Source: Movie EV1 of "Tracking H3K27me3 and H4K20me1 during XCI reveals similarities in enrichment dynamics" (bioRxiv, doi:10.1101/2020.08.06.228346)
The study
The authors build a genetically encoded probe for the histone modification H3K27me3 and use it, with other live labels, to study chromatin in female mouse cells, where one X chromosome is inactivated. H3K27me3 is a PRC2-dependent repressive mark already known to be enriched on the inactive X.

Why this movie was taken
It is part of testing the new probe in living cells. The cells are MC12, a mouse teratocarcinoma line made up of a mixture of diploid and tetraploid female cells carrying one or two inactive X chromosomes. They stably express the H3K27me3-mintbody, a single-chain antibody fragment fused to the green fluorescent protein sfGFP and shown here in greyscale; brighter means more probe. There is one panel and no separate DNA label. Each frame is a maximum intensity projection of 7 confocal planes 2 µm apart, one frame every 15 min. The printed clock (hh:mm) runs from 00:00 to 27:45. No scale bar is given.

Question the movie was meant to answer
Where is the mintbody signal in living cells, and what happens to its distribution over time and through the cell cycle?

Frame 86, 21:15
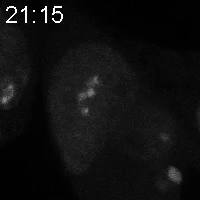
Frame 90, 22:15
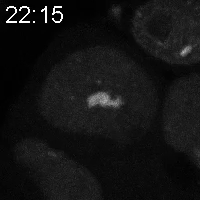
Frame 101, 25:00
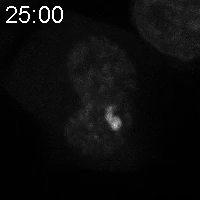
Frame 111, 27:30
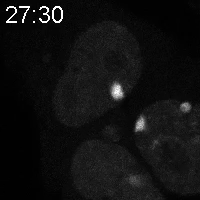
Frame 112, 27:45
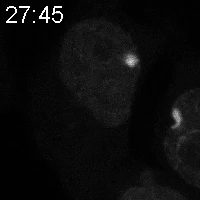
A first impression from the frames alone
A tail of Xi outside the new nucleus is followed by a faint round body at that place, possibly a micronucleus carrying part of Xi. Seen: at 26:00 the lower daughter's Xi lies at the nuclear edge facing its sister and sends a thin, weakly marked tail beyond the nuclear outline. From 26:15 a faint round probe-containing body sits near there. It is present at 26:45 and 27:30 and travels with the lower nucleus. That nucleus later shows only a weak marked body. Established: lagging or bridged chromosomes can form micronuclei, and X is over-represented in micronuclei of female human cells. Inference: a trailing Xi arm may have been left outside the envelope or broken off, making Xi prone to segregation errors in this line. Against this, the round body is much dimmer than Xi, so it might hold little marked chromatin, or be a bleb or a midbody-related fragment.

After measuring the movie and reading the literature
Faint body beside daughter nucleus, probably without Xi
After one cell divides, a small round body sits beside one daughter nucleus in all seven later frames and may be a tiny extra nucleus, but in none of them does it carry more of the probe than an ordinary piece of nucleus, so nothing ties it to the inactive X chromosome.

What could not be tested comes first. The movie has no DNA, envelope or X label and follows one division, so neither the nature of the body nor any error-proneness of the inactive X (Xi) can be established.

When a nucleus re-forms after division, chromosomes left outside can gain their own envelope as a micronucleus. The first reader proposed this fate for part of Xi. The two things seen are real; the link between them is not supported.

The tail. In one frame (26:00) a faint wedge extends from the lower daughter's Xi past the nuclear edge. It measures 20-25 grey, against 11-12 for cytoplasm and 125 for Xi, and is printed in Fig 1C. It is no brighter than ordinary nucleoplasm.

The body. In seven of seven frames from 26:15 to 27:45 a round body stays beside the lower nucleus, at 0.63-1.00 of the step from cytoplasm to nucleoplasm. That suits a small micronucleus or nuclear lobe, but the label is inference. A bleb is the main rival, helped by a core below the nucleoplasm mean in five of seven frames.

No excess mark. The core exceeds the 95th percentile of equal discs in the same nucleus in zero of seven frames. An earlier sum over the whole body was biased low by its rim and is not relied on. A bright detached body in a neighbour reads 39-168 on the same test, above the body in six of six frames, though focus nearly hides it in one. H3K27me3 is preserved or enriched in micronuclei elsewhere, which makes an unmarked Xi fragment less likely, not impossible.

Position. The tail lies 21 px from Xi on the same side; the body lies 80 and 55 px from Xi in the only two measurable frames. The nucleus is cut by the frame edge, so the angles are rough.

Evidence the other way. The lower Xi's integrated signal falls from 7,059 at 26:00 to 3,420 at 27:30, and at 27:30 its sister is bright while it is dim. But it was already 4,307 before the tail, and the sister drops as low (60-72 peak) through focus alone. Loss is unproven, not excluded.

Source. A displaced non-Xi chromosome cluster at 25:30 is a possible origin; it was not traced. Fig 1B shows one lobed MC12 nucleus without Xi in the lobe.

Verdict: observation partly confirmed, Xi interpretation not supported. Ordinary micronucleus or lobe about 65%, bleb 25%, Xi fragment 5%, aggregate 5%. Nearest opened paper: PMC6505630; no new principle remains. The source mentions neither tail nor body; Figs EV1-EV4 were not in the supplied files.

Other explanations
1. Micronucleus with a piece of Xi broken from the tail (first reader): about 5%. For: tail precedes the body by 15 min in the same daughter; lower Xi integrated signal falls after 105 and is dim in 111 while its sister is bright. Against: 0 of 7 frames with core excess; body far from Xi in the 2 measurable frames; lower Xi already dim in 104. An unmarked fragment is not excluded.
2. Cytoplasmic bleb, vesicle or midbody remnant: about 25%. For: first seen on the side facing the sister; core below nucleoplasm mean in 5 of 7 frames; no DNA stain. Against: about twice cytoplasmic brightness for 1.5 h.
3. Probe aggregate: about 5%. The original scFv aggregated and bright dots occur in EV2, but this body is dim and diffuse.
The tail (1 frame): trailing chromatin or unfinished nuclear edge versus cell-edge protrusion or midbody bridge; undecided.

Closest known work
Nearest opened: PMC6505630 (passages), whole-chromosome micronuclei followed live in PtK1 cells. Same: micronuclei form at mitotic exit and persist. Differs: H2B label, induced errors, no Xi. What is left as new: one presumed micronucleus in a mintbody-labelled MC12 cell, with no new principle.
PMC10322720 (opened at passages): H3K27me3 preserved or enriched in micronuclei of fixed cells; not live, not Xi.
PMC9300461 (opened at passages): peripheral, polar chromosomes mis-segregate more; human cells, Xi not tracked.
PMC12431858 (opened at passages): by its abstract mitotic Xi keeps high H3K27me3; no micronuclei in passages returned.
PMC7926250 (opened at passages): published source.
PMC6051344 (title/abstract only): micronuclear chromatids mis-segregate again. Excess X in micronuclei of women is a lead from memory; searches 16, 25, 29 and 30 returned no paper testing it.

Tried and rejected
Tests that cannot be run: DNA/lamin label, X-paint, 3D stacks, more divisions. Test added on review: core disc against a null of equal discs in the same nucleus; 0 of 7 in excess. Withdrawn: summed signal over a 7-px disc as proof of no mark, since rim blur biases it low. Weakened: dim lower Xi as pure focus jitter; the integrated fall after frame 105 goes the other way. Position argument rests on 2 frames. Frame 112 null includes the frame-cut nuclear edge (5th percentile 14.4), so only its upper tail is used. EV2 blob threshold caught pieces of nuclei, so no count is claimed. Frames 103-112 are not duplicates.

